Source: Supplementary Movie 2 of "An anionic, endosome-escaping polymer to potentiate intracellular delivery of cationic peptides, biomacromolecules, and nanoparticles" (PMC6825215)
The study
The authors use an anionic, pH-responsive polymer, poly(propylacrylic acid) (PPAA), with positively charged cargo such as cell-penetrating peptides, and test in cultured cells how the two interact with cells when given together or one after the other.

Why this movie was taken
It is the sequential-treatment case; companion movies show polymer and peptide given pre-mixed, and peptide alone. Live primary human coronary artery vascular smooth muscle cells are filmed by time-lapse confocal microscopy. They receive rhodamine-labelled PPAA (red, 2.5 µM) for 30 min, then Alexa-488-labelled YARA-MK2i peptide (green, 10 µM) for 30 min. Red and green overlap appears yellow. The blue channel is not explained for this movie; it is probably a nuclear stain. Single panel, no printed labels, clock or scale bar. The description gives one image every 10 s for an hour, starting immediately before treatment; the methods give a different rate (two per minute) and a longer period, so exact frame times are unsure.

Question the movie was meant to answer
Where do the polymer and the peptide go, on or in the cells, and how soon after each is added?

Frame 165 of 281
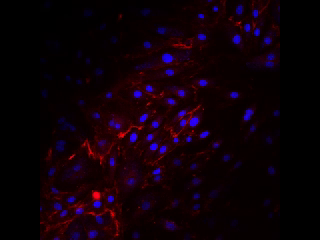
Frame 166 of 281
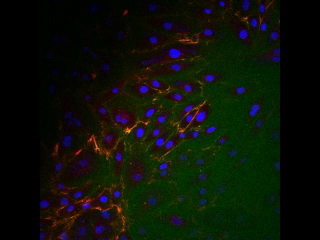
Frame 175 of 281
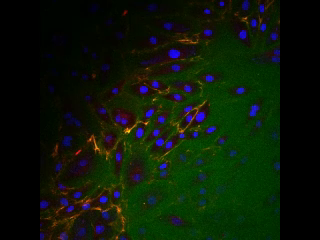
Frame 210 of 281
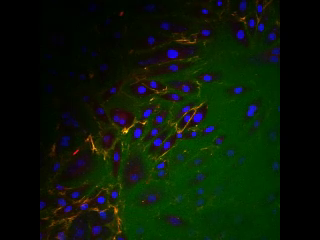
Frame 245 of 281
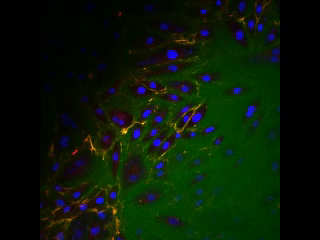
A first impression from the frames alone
Polymer already settled on cells captures peptide within one recorded image and holds it for the rest of the movie. Seen: the borders carry only rhodamine-PPAA at frame 165 and both labels at frame 166, while free polymer haze drops and bound polymer stays. Peptide on borders rises with supply until about frame 175, then holds nearly level. Established: PPAA carboxylates are anionic at neutral pH and the peptide is cationic. Inference: an anionic coat on an anionic cell works as a docking layer, so the two need not be pre-mixed. Capture is confined to discrete sites, so it may concentrate cargo locally rather than over the whole cell. This directly answers the movie's question, so it is partly expected.

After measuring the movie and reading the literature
Polymer-coated cell edges pick up added peptide
Muscle cells first coated with a negatively charged polymer show the positively charged peptide on most of the same polymer-lined edges in the first image after it is added, and it stays there while peptide remains in the fluid; the authors already report and illustrate this.

The movie cannot give a binding rate or test retention after peptide removal: the medium is exchanged, with z-stacks around it, between frames 165 and 166, and peptide stays in the fluid to the end. Nor does it test charge.

Within those limits the observation is real. I marked polymer sites from images before any peptide and followed green there. Of 38 polymer patches in this one field, 37 survived the exchange. Of these, 34 carried peptide above bleed-through in the first images and 35 at plateau. Stricter tests are less complete: 30 of 37 exceeded chance placement and 27 of 37 exceeded local fluid by 1.3-fold. Two gained nothing, including a bright red rod, so red material alone is not sufficient. Mean border green rose from 3.2 to 13.5, then 17.3, and ended at 16.9; the pixel correlation with earlier polymer was a modest 0.41, against 0.075 at most by shifting. Weakly polymer-positive pixels showed no gain.

Bleed-through fails: green was 7% of red beforehand and stayed so on the rod. Trapped fluid may explain some faint lines, but gaps between cells reached 2.95 times local fluid here and only 1.21 in peptide-alone cells, a sparser field. Peptide alone lit no edges; pre-mixed material decorated cells in both colours.

The first reading needs three corrections. The climb to frame 175 follows the fluid. Bound polymer signal is not steady but falls about a quarter. And 'holds' is true of the mean under continuing supply: 27 of 35 gaining patches kept at least 75% of plateau and 8 did not. No diffuse entry was seen, though vesicles would be missed.

A docking layer is the best explanation. The electrostatic part is inferred, resting on the paper's other data: surface charge falls with polymer and recovers with peptide, a peptide without its cationic sequence gains almost nothing, and reversing the order gives far less peptide.

All of this is in the source. The text states immediate surface colocalization; Supplementary Fig. 15 prints stills matching this field before, immediately after and later; Supplementary Figs 12 and 16 repeat it in other fields. Pyrenebutyrate pre-incubation and native glycosaminoglycan docking are related precedents. What remains new is a small unplotted time course, which bleaching or focus could partly explain.

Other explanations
1. Rhodamine bleed-through: <2%. Pre-peptide green/red is 0.07; the rod stays at 0.07 after peptide while most borders reach about 0.3-0.7.
2. Fluid trapped in gaps between dark cells: about 5% as main cause, but it may account for some of the 10 objects not above 1.3x fluid. Gap test: in Movie 3 gaps the 95th percentile is 0.94 and maximum 1.21 of local fluid; in Movie 2, 1.23 and 2.95. Movie 3 has fewer gaps (892 against 4,493 px), so the match is imperfect.
3. Binding to native edges without polymer: about 3%, absent in Movie 3.
4. Residual free polymer complexing with peptide and settling: about 10% as a minor part; some red haze stays (3.5), but the pattern copies the earlier polymer map at once.
5. Non-electrostatic binding: 15-20%, not tested in the movie; Fig. 1f argues against it.

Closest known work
Nearest, opened: PMC6825215, the source paper; same cells, stills, and interpretation. Left over: only the border time course (plateau with rising green/red) and the per-object count.
PMC10537354 (opened): pre-incubation with the anionic hydrophobic counterion pyrenebutyrate raises uptake of cationic peptide-coupled cargo in bacteria, citing mammalian work; small molecule, no border imaging.
PMC5490399 (opened): octaarginine binds anionic cell-surface glycosaminoglycans, by in-cell NMR; native coat.
PMC11310902 (abstract opening only): polysulfonate brushes capture BMP on biomaterials.

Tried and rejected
Bleed-through, whole mask and per object. Random-shift null per pixel and per object. Peptide-alone and pre-mixed movies with the same measures. Trapped-fluid test, including gaps only. Entry over nuclei and perinuclear cytoplasm: flat, but insensitive to vesicles and without a diffuse positive case, so not evidence of no entry. Binding rate and retention after washout: cannot be run on these files.

